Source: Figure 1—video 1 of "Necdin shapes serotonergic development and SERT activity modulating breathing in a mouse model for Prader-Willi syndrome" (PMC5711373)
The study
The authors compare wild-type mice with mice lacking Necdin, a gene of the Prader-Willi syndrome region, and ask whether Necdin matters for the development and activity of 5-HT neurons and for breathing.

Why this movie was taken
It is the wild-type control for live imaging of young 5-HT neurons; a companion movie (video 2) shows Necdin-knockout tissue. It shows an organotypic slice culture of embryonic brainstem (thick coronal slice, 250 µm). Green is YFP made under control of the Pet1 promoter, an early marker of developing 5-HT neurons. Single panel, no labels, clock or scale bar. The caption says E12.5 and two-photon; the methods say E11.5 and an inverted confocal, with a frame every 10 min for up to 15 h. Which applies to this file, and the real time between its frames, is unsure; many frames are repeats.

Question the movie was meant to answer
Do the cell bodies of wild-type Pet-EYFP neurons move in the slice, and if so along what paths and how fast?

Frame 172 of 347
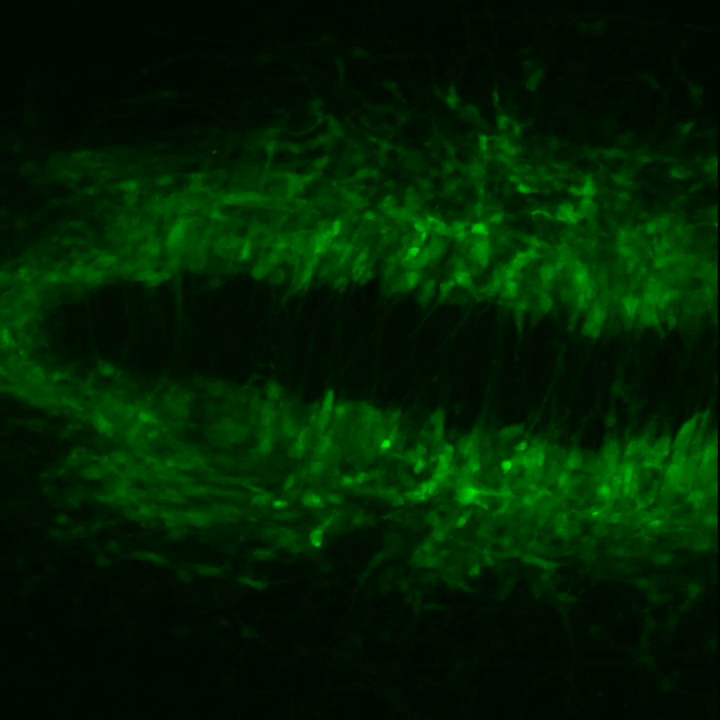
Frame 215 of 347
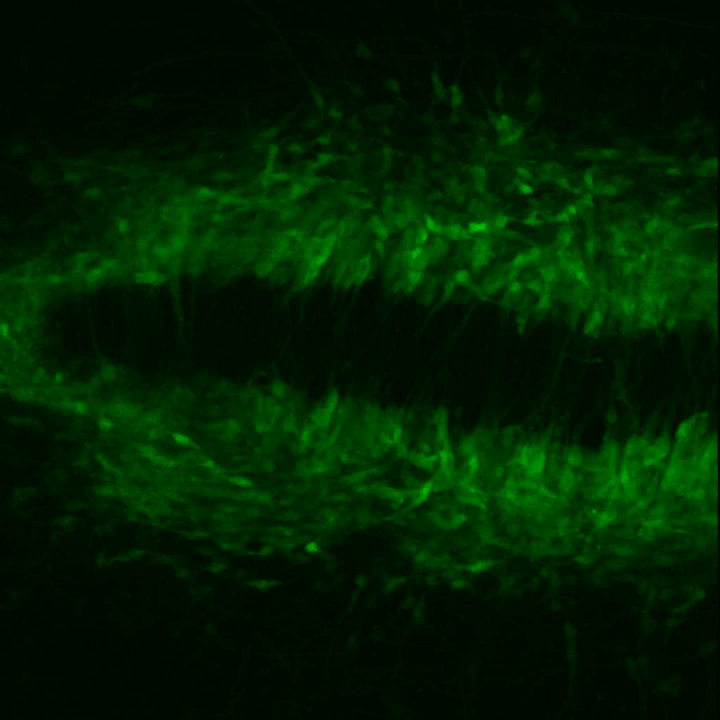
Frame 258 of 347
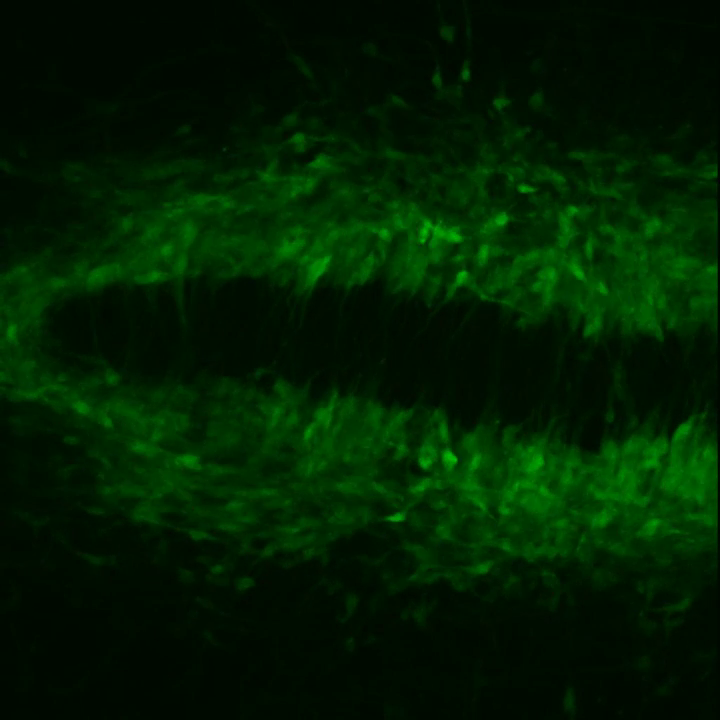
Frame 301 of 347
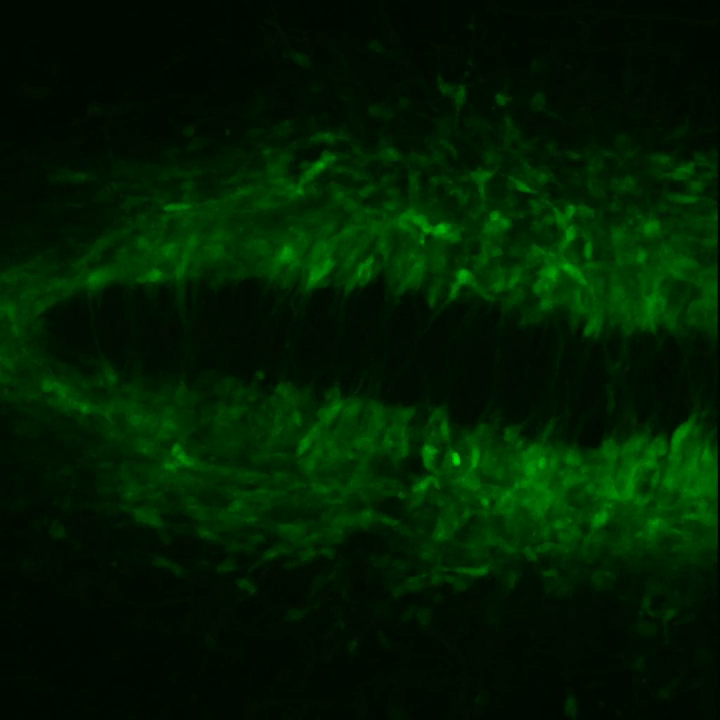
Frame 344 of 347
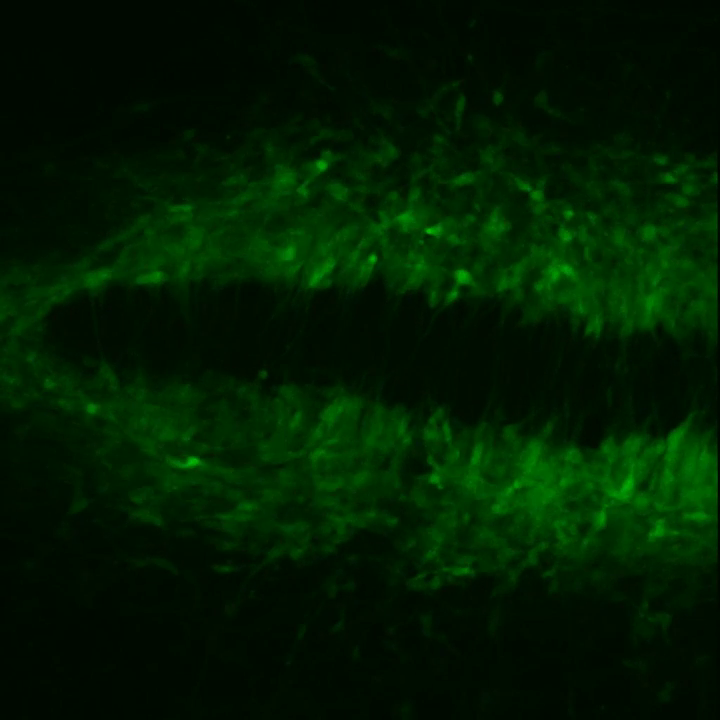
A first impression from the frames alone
A hooked process reaches into the midline strip and a small round body is then left there. Seen: around frames 226-258 a short curved process arches from the band's inner edge into the strip. By about frames 265-275 a small round labelled body sits just off the edge, and it stays almost fixed to frame 344 while the band dims. The notes do not mention it, and it runs against the prevailing direction, since strip somata moved into the bands early on. Inference: it could be a neuron displaced back toward the midline, a detached process tip or cell fragment, or a dying cell extruded from the band. Continuity between hook and body is not proven in these sampled frames.

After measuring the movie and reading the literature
A nerve-cell process balls up into a bead
In one slice of embryonic mouse brainstem, one thin arched strand at the edge of a band of young serotonin neurons thickens at one side and turns into a small round bead that then stays almost still to the end of the movie; it is probably a collapsed neuronal process, but whether it is cut off, or is a small dying cell, cannot be told from this movie.

What cannot be tested comes first: with one plane and one cytoplasmic label, this movie cannot show whether the body has a nucleus, is dying, or is cut off from its cell.

Young serotonin neurons in this wild-type slice form two bands beside a dark strip. The first reader saw a hook and later a round body at the inner edge of the lower band, and could not say whether they were one object. The movie has 81 distinct images. Followed image by image, one hook becomes one round body, in one of the two movies.

The hook is an arch with both feet on the band, over a dark pocket, with a faint strand into the strip. A thin arch is seen at this edge long before frame 226. Between frames 248 and 274 its left half thickens while its right half fades, and the strand fades soon after. Such an opposite shift appears in only 3 of 550 windows at other edge sites, and nearby sharpness shows no step. The arch and the body are therefore probably the same material.

Three measurements went against my first reading. The total signal looked conserved, but its change (14%) is typical of other windows (15%), so that adds nothing. The body looked too dim for a cell beside hand-picked somata, but 38-44% of 359 compact bodies in this movie are as dim or dimmer. And a faint bridge to the band remains, so separation is not shown. The body also drifts slightly more than the tissue and moves about 4 px toward the strip at one stage.

The best reading, at about 0.55, is that a thin neuronal process lost attachments and rounded up. A small dying cell, a thin dim neuron rounding up, and an object from another depth remain open. A neuron travelling back to the midline is not supported: the body forms at the arch's own level and does not advance into the strip.

The knockout movie has no such collapse that I saw, but shows one smaller bead left behind from a branch tip of a moving neuron. These are different events, one each, and allow no rate or genotype statement.

The source paper measures soma paths and speed and does not report this in the text and Figure 1 panels examined. The nearest paper opened shows process withdrawal leaving a particle in chick neural tube. What remains new is a single traced example in this tissue, of modest interest.

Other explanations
1. Small dying cell or apoptotic body, about 0.2. For: round, compact, immobile, brightens relative to the band; ball signal not below many other bodies. Against: no blebbing, break-up or loss over 17 images. No death marker, so untested.
2. Thin or dim neuron whose soma lay flattened in the arch and then rounded, including a neuron displaced toward the midline, about 0.12. For: signal range; about 4 px shift toward the strip img67-78. Against: forms at the arch's level; no real advance into the strip.
3. Object entering from another depth, or debris, about 0.13. For: single plane; label rises before collapse. Against: arch-to-ball continuity, no sharpness step. Z-stack needed.
4. Uptake by an unlabelled cell in the dark pocket: compatible with the best explanation or rival 1; nothing labels the pocket, so untested.
5. Repeated frames, saturation or display artefact: not supported.

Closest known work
NEAREST OPENED: PMC5653239, chick neural tube slices: newborn neuron's apical process withdraws and an abscised particle is left. Same: process withdrawal leaving a labelled remnant. Differs: remnant is an apical tip at the ventricle; here an arch rounds up beside the band and separation is not shown.
PMC7892903 (opened), review: process retraction starts neuronal migration; apical abscission leaving the primary cilium not reported in developing mouse brain at that time. This bead cannot be called apical abscission.
PMC9950420 (abstract only): migrasomes from swelling retraction fibres; different cells, scale here unknown.
PMC4327575 (abstract only): neurite scission in pruning; different system.
PMC4066580 (Das and Storey): not available. Hawthorne et al. 2010: cited by the source, not opened.
LEFT AS NEW: one traced arch-to-bead event in embryonic Pet1-lineage tissue; not found in 10 title/abstract searches.

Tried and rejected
Signal conservation as proof: dropped after the null test. Dimness as proof against a soma: dropped after the larger reference set. Complete detachment: dropped, faint bridge remains. Ball wholly fixed after drift: narrowed. Wild-type versus knockout rate: not attempted; blob tracks (47 and 62) are mostly somata. Early Gaussian fits at img60-61 were poor on the elongated shape and ignored. Wild-type body at (315,545) as a repeat: rejected, soma-sized and tethered.

